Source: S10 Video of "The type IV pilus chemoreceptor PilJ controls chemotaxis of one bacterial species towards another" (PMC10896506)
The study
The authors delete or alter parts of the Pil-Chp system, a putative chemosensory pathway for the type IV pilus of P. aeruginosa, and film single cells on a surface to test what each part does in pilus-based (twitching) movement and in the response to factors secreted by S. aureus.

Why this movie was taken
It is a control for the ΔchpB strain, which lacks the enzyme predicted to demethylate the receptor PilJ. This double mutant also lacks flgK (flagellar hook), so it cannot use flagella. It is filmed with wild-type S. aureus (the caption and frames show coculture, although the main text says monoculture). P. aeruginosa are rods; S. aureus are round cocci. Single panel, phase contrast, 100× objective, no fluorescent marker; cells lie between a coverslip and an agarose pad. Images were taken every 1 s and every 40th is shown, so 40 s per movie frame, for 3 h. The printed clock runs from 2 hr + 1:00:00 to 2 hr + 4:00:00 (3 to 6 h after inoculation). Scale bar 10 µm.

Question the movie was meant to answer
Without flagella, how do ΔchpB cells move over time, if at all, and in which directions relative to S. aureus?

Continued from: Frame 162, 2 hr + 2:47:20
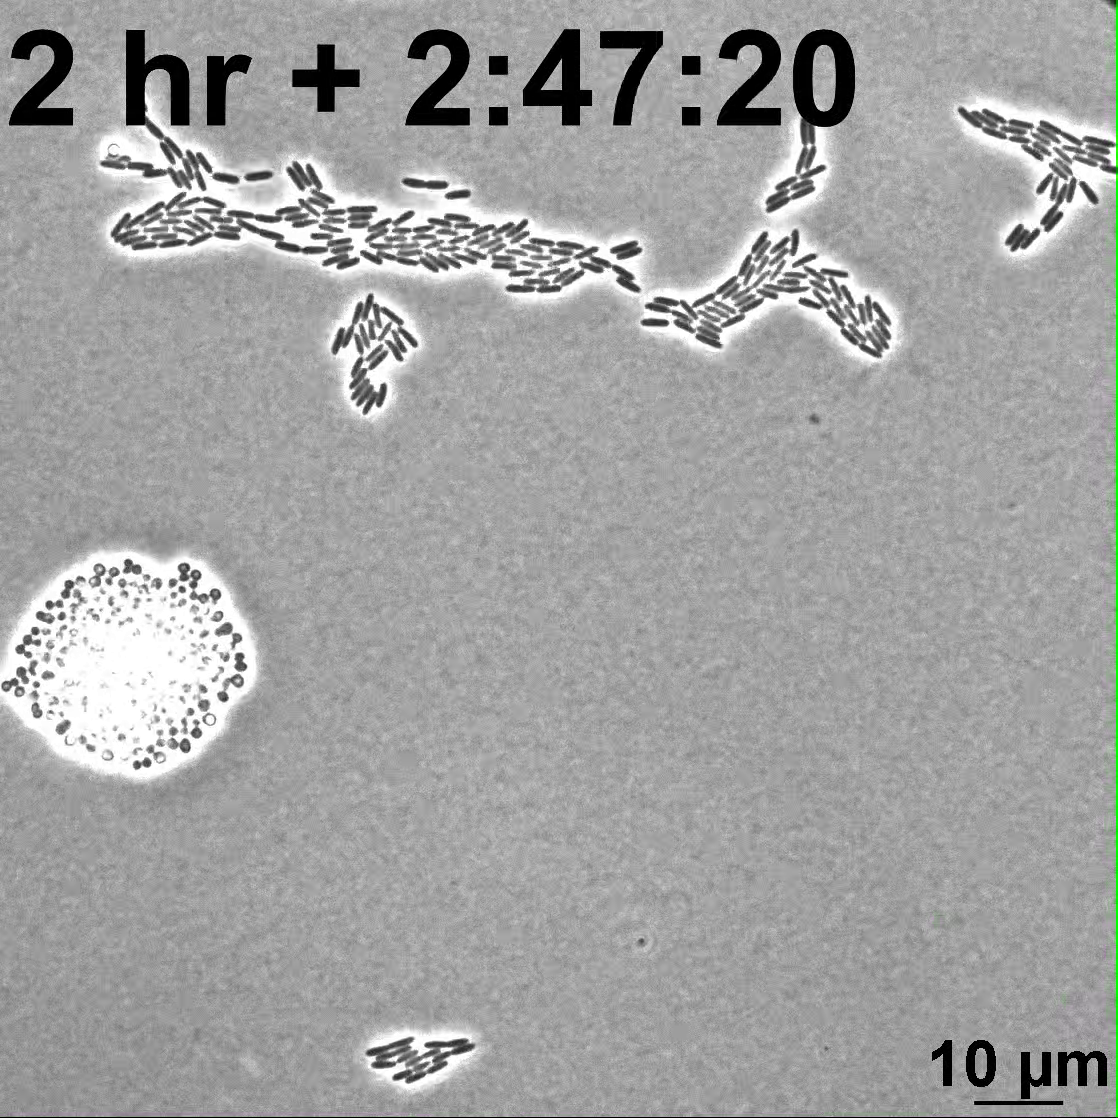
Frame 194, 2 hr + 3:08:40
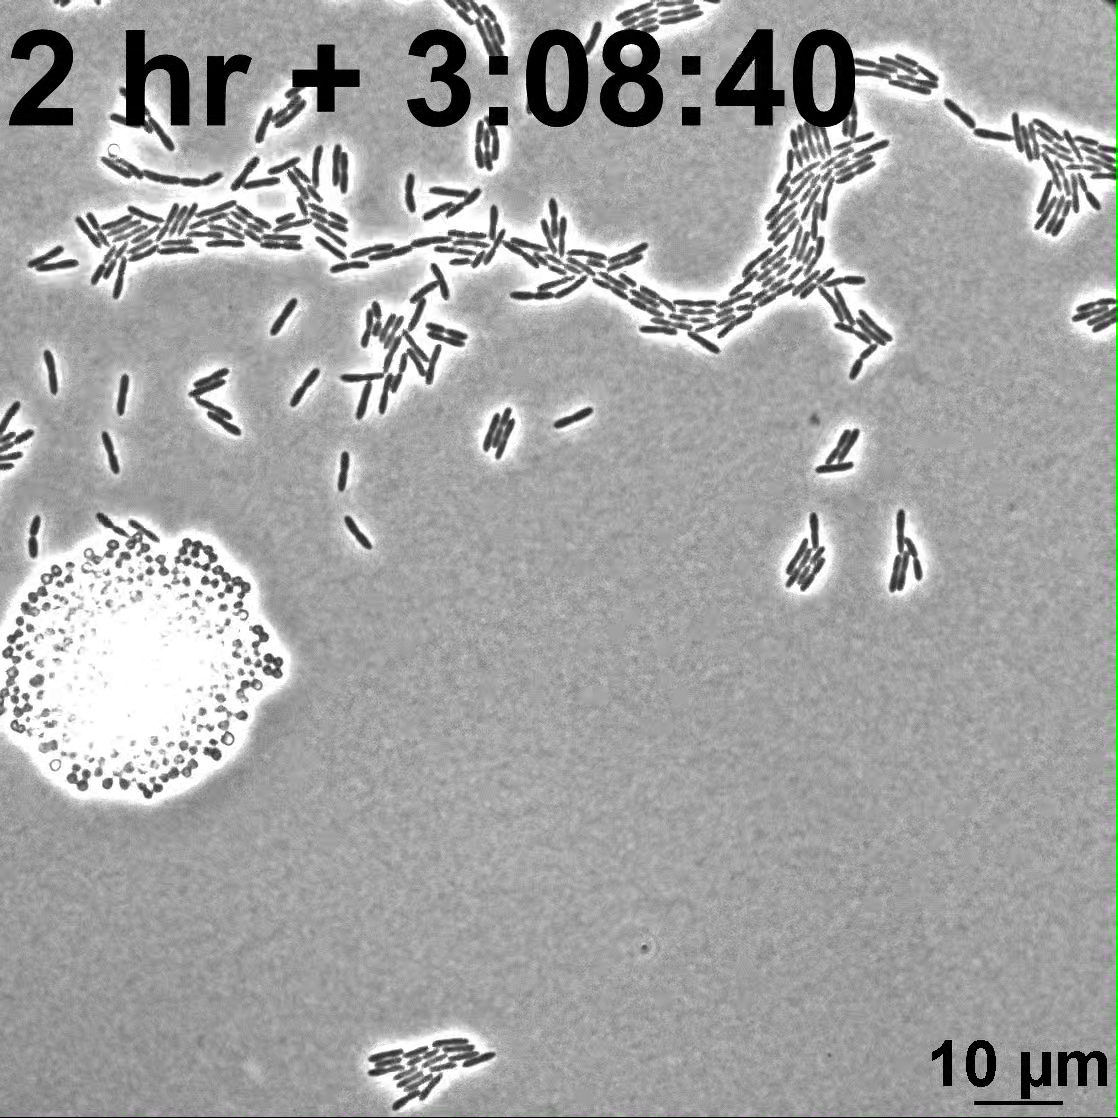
The flagellum-less ΔchpB rods now disperse as packets and lasting single cells, and some reach S. aureus. The teardrop packet links to the raft behind it by 2:48:40, then breaks up. Three rods cross to the near rim, the first by 2:53:20 and all by 2:54:00, lie wedged beside the outermost cocci for about 2 min, then let go. From 2:58:00 a packet of roughly seven to ten rods follows, covering nearly 30 µm in about 200 s to touch the rim, but it slides on past and has mostly left the field by 3:05. Growth cannot do this, so type IV pili probably pull these cells. Approach is clear here, yet contact does not hold them.

Steering remains unproven: several singles near S. aureus barely move from 3:01:20 to 3:08:40, other rods spread from the colony's opposite side, and the packet beyond the cocci stays put. Packets shed by the rear arm travel over 20 µm and stall, still far from S. aureus. The cluster expands a few micrometres, with no rod seen deeper than its outermost cocci.

Meanwhile the main colony parts around 3:00:00 and rejoins, so single-cell escape coexists with group cohesion.

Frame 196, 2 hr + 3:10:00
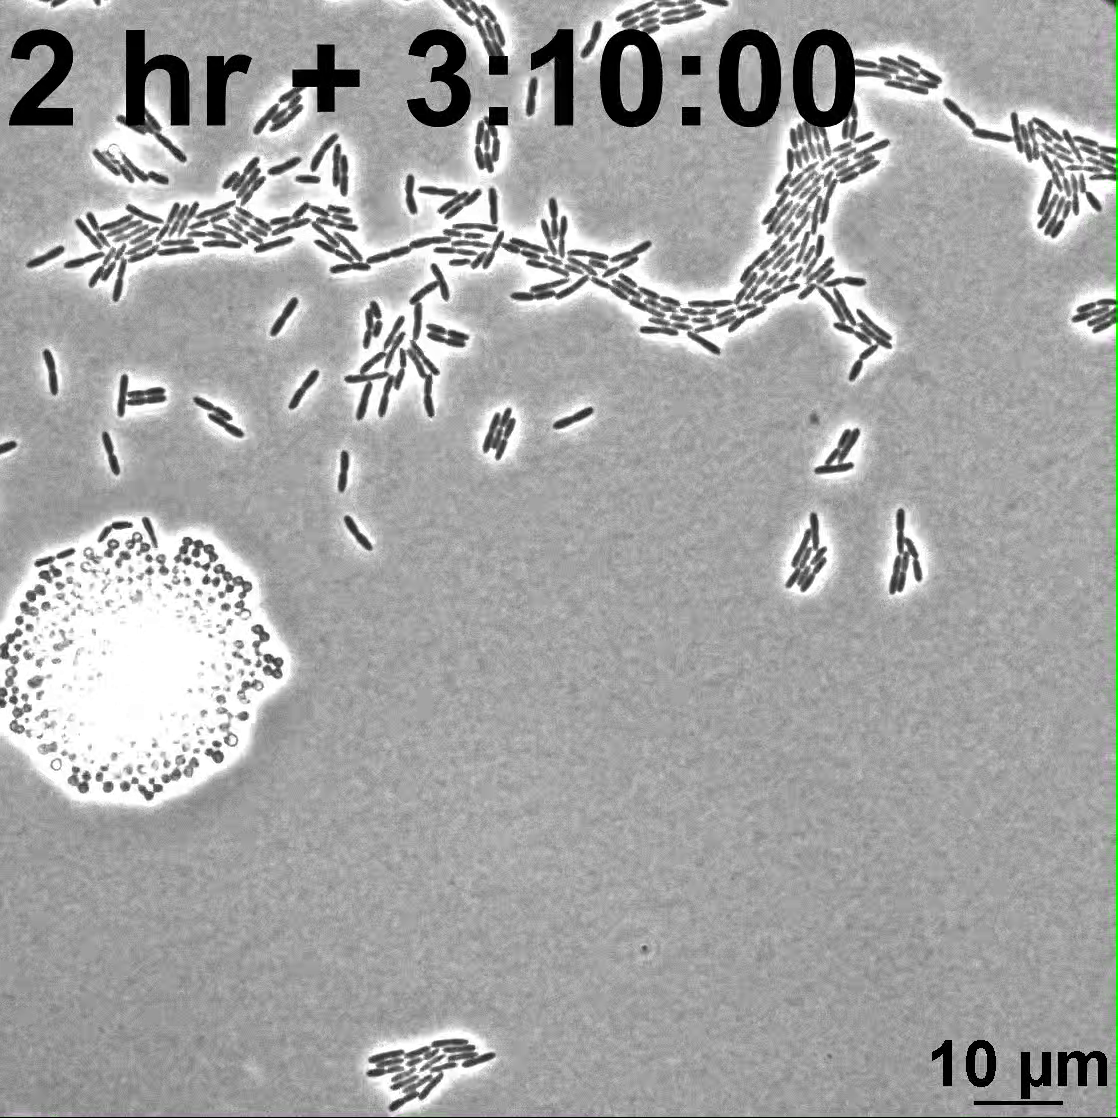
Flagellum-less ΔchpB rods now come to lie along the S. aureus cluster. Within 40 s, rods at its near edge rearrange so that two pairs lie along the rim, while another rod rests at an angle beside them. One pair may be the constricted rod, perhaps dividing, that stood just off the cluster before. Pilus pulling probably brings rods to the rim, where packed cocci or capillary forces could align them lengthwise. Whether they stay cannot be judged over 80 s, and none enters.

Nearby movement still has no common direction. A pair leaves a V-shaped foursome and travels about 7 µm in 80 s, mostly sideways to the cluster, stopping in a T against a lone rod. Most of a packet exits the field within 40 s, while several singles equally close to S. aureus stay put. Any signal from the cocci thus does not move all cells alike.

The main colony's narrow links shift only slightly, and its far packets and the cocci barely change.

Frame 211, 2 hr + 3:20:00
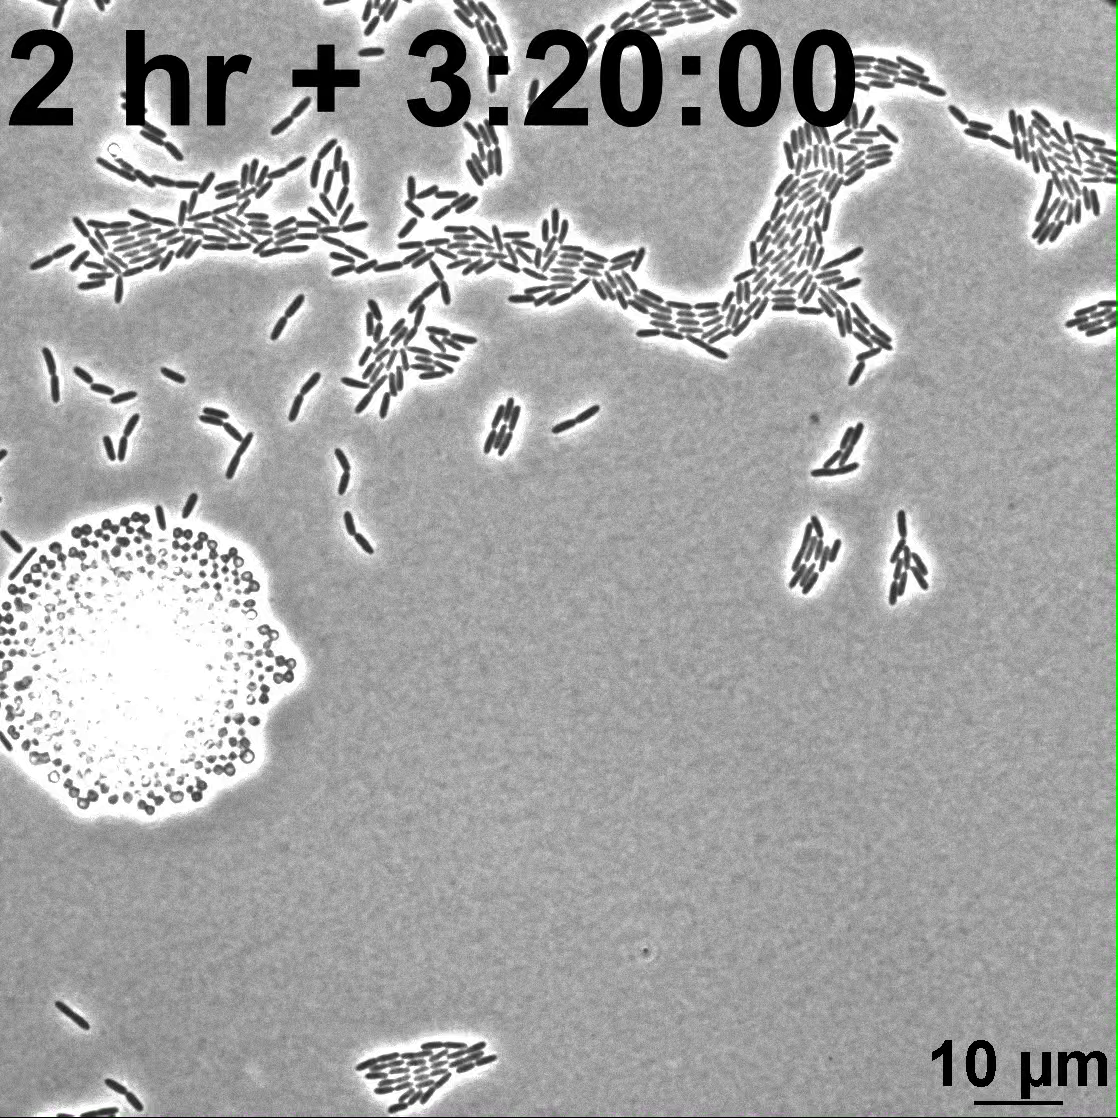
The flagellum-less ΔchpB rods do not stay with S. aureus: about half a dozen work along the near rim from 3:12 to 3:16, changing places almost every 40 s, but most have left or shifted by 3:20:00. Only one upright rod then touches that stretch, with another just outside and one lying along the rim farther round.

Traffic runs both ways. A rod, probably the one that lay at an angle on the rim, stands just off it by 3:10:40. When the T breaks up by 3:12:00, one of its three rods has probably travelled inward to the rim or close to it. A single rod then pivots a few micrometres from the cocci, comes close again around 3:14:40, and by 3:18:40 meets a pair about 10 µm away. Approach followed by retreat fits type IV pili switching poles, though cell identity is uncertain between images. Such reversals weaken the case for steady attraction but do not exclude brief biased moves.

Other singles stay almost in place while constricting or kinking at mid-cell, so these stationary cells are growing and probably dividing. Two rods enter beyond the cluster around 3:14:40 and remain over 20 µm from it. The main colony keeps exchanging links, and the cocci spread about 2 µm, without visible invasion.

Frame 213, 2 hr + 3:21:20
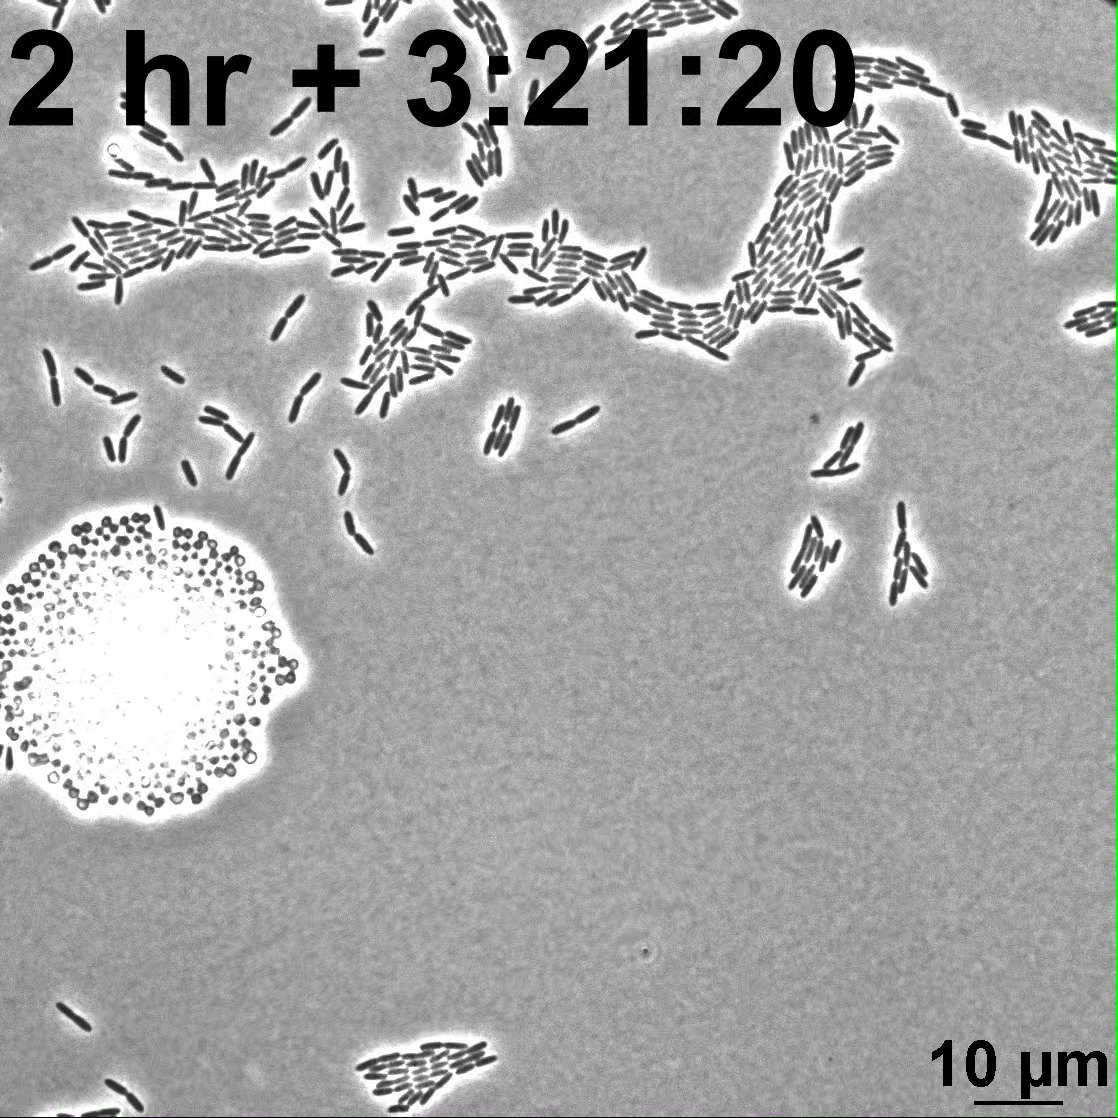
The flagellum-less ΔchpB rods keep leaving the rim of the S. aureus cluster. Within 40 s the rod that stood just outside has probably moved about 4 µm away and turned to a new angle, and it then stays put. Over the same 40 s, the two rods on the rim farther round disappear from their places, having slid along it or left the field. Type IV pilus retraction explains such a short burst and pause better than growth does. Only the upright rod still holds its place on the near rim, so contact with cocci seems to be brief for most cells. That makes lasting attraction to the cluster less likely, although three rods are too few to show repulsion.

The main colony only exchanges neighbours. A closed loop of rods on its side away from the cocci opens into a V, and the raft beside the central link loosens. Most singles and packets, and the cocci, stay put, so movement remains individual and intermittent.

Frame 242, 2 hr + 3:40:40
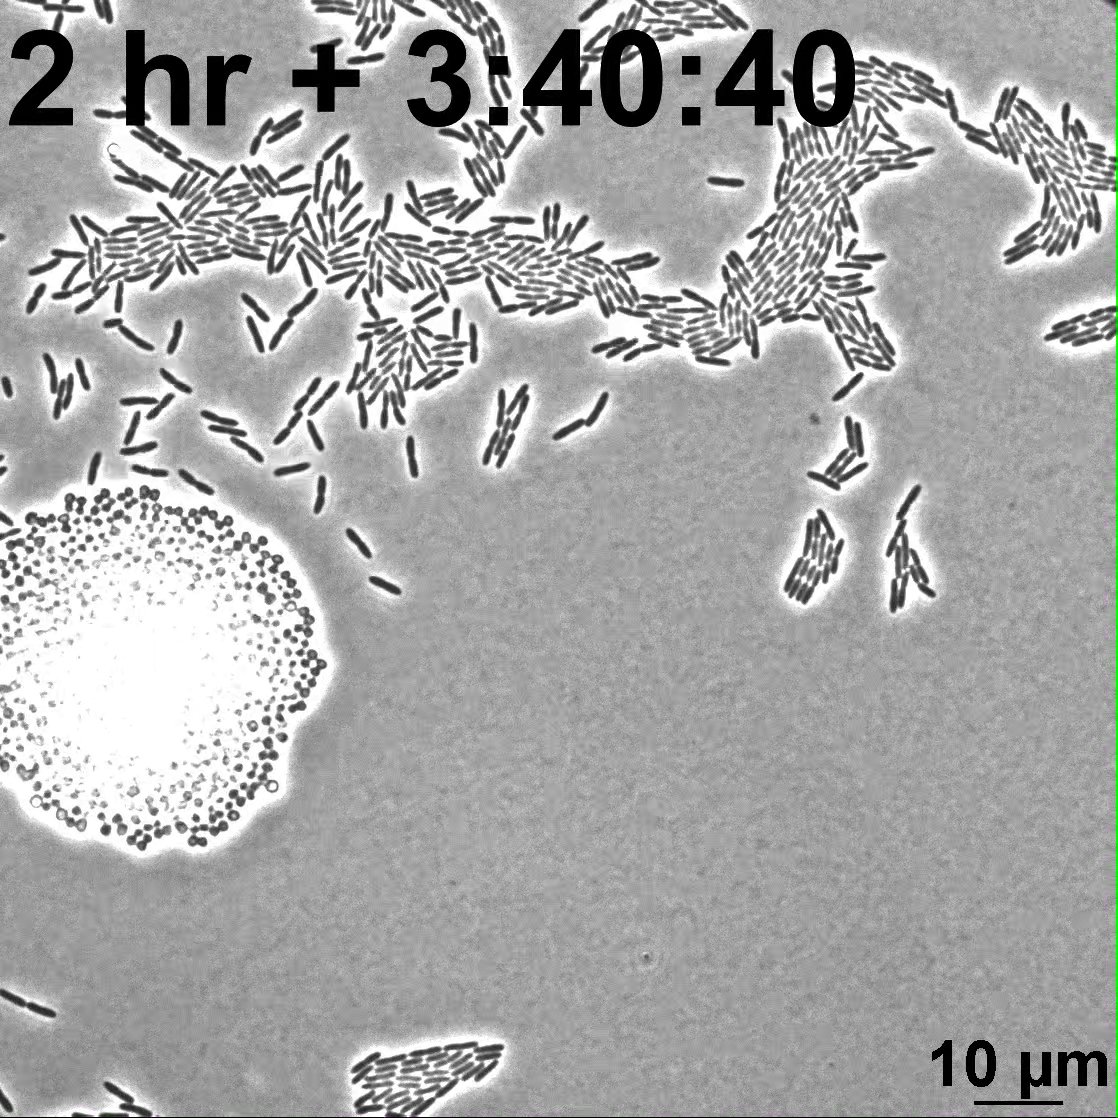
Flagellum-less ΔchpB rods keep visiting the S. aureus rim without staying, so my last note's picture of cells simply leaving was too one-sided. By 3:28:00 several rods lie on or across the near rim. The long-standing upright rod can no longer be identified there at 3:34:00, when two others lie side by side along it. By 3:40:40 a changed set sits at or just off the edge. Type IV pili probably drive this turnover, but the cocci also advance about 3 µm, so some contacts may be passive. Rods wedge among the outermost cocci at most.

More single rods now occupy the ground between colony and cluster. Division supplies some: a kinked rod opens into a V, and later separate rods lie there, a few micrometres farther out. This crowding therefore cannot by itself show attraction. One rod also appears alone between the colony's arms by 3:34:00, then stays put.

The main colony thickens and closes gaps, while the packet beyond the cocci gains rods in place, so growth continues even where travel has stalled.

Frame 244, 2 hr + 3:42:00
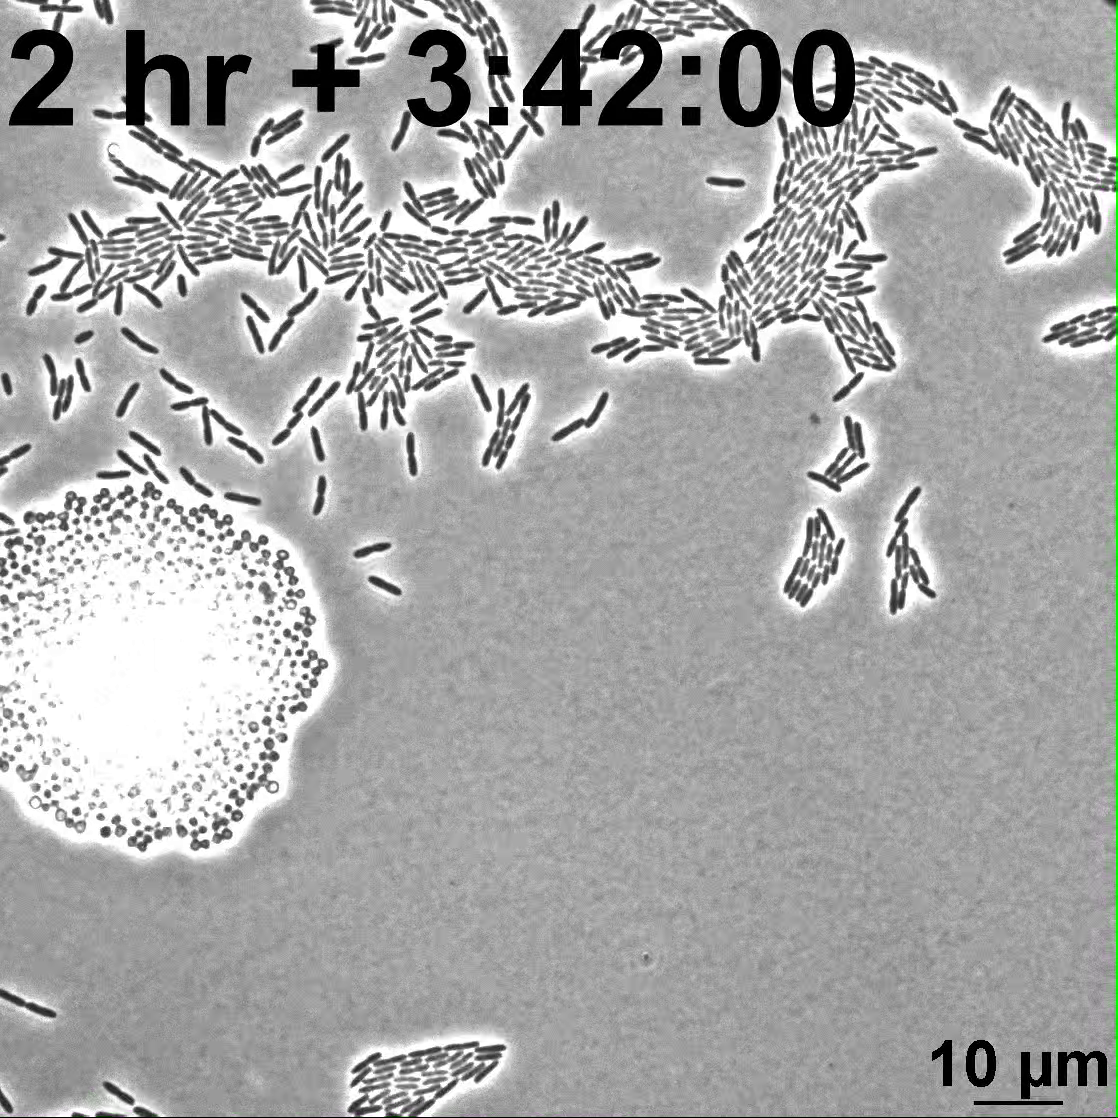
Flagellum-less ΔchpB rods keep moving individually in quick bursts around the S. aureus cluster, most likely with type IV pili. Within 40 s a Z-shaped group just off the near rim breaks up; by 3:42:00 several rods lie close to the cocci there, while others line up beside a pair farther back. Another rod probably covers about 6 µm over 80 s to end along the rim, a clear short approach.

Neighbours respond differently. Of two singles beside the cluster, one swings through roughly 60°, mostly in the first 40 s, and ends slightly farther out, while the other stays put. A pilus pulling sideways on one pole would pivot a cell like this, and growth would not. On the side facing the open ground, a rod slides about 6 µm out of the main colony to meet an outlying packet.

Approach, pivoting and pausing thus coexist within micrometres, so a shared bias toward S. aureus remains unproven. The cocci and distant packets barely change, and no rod visibly enters the cluster.

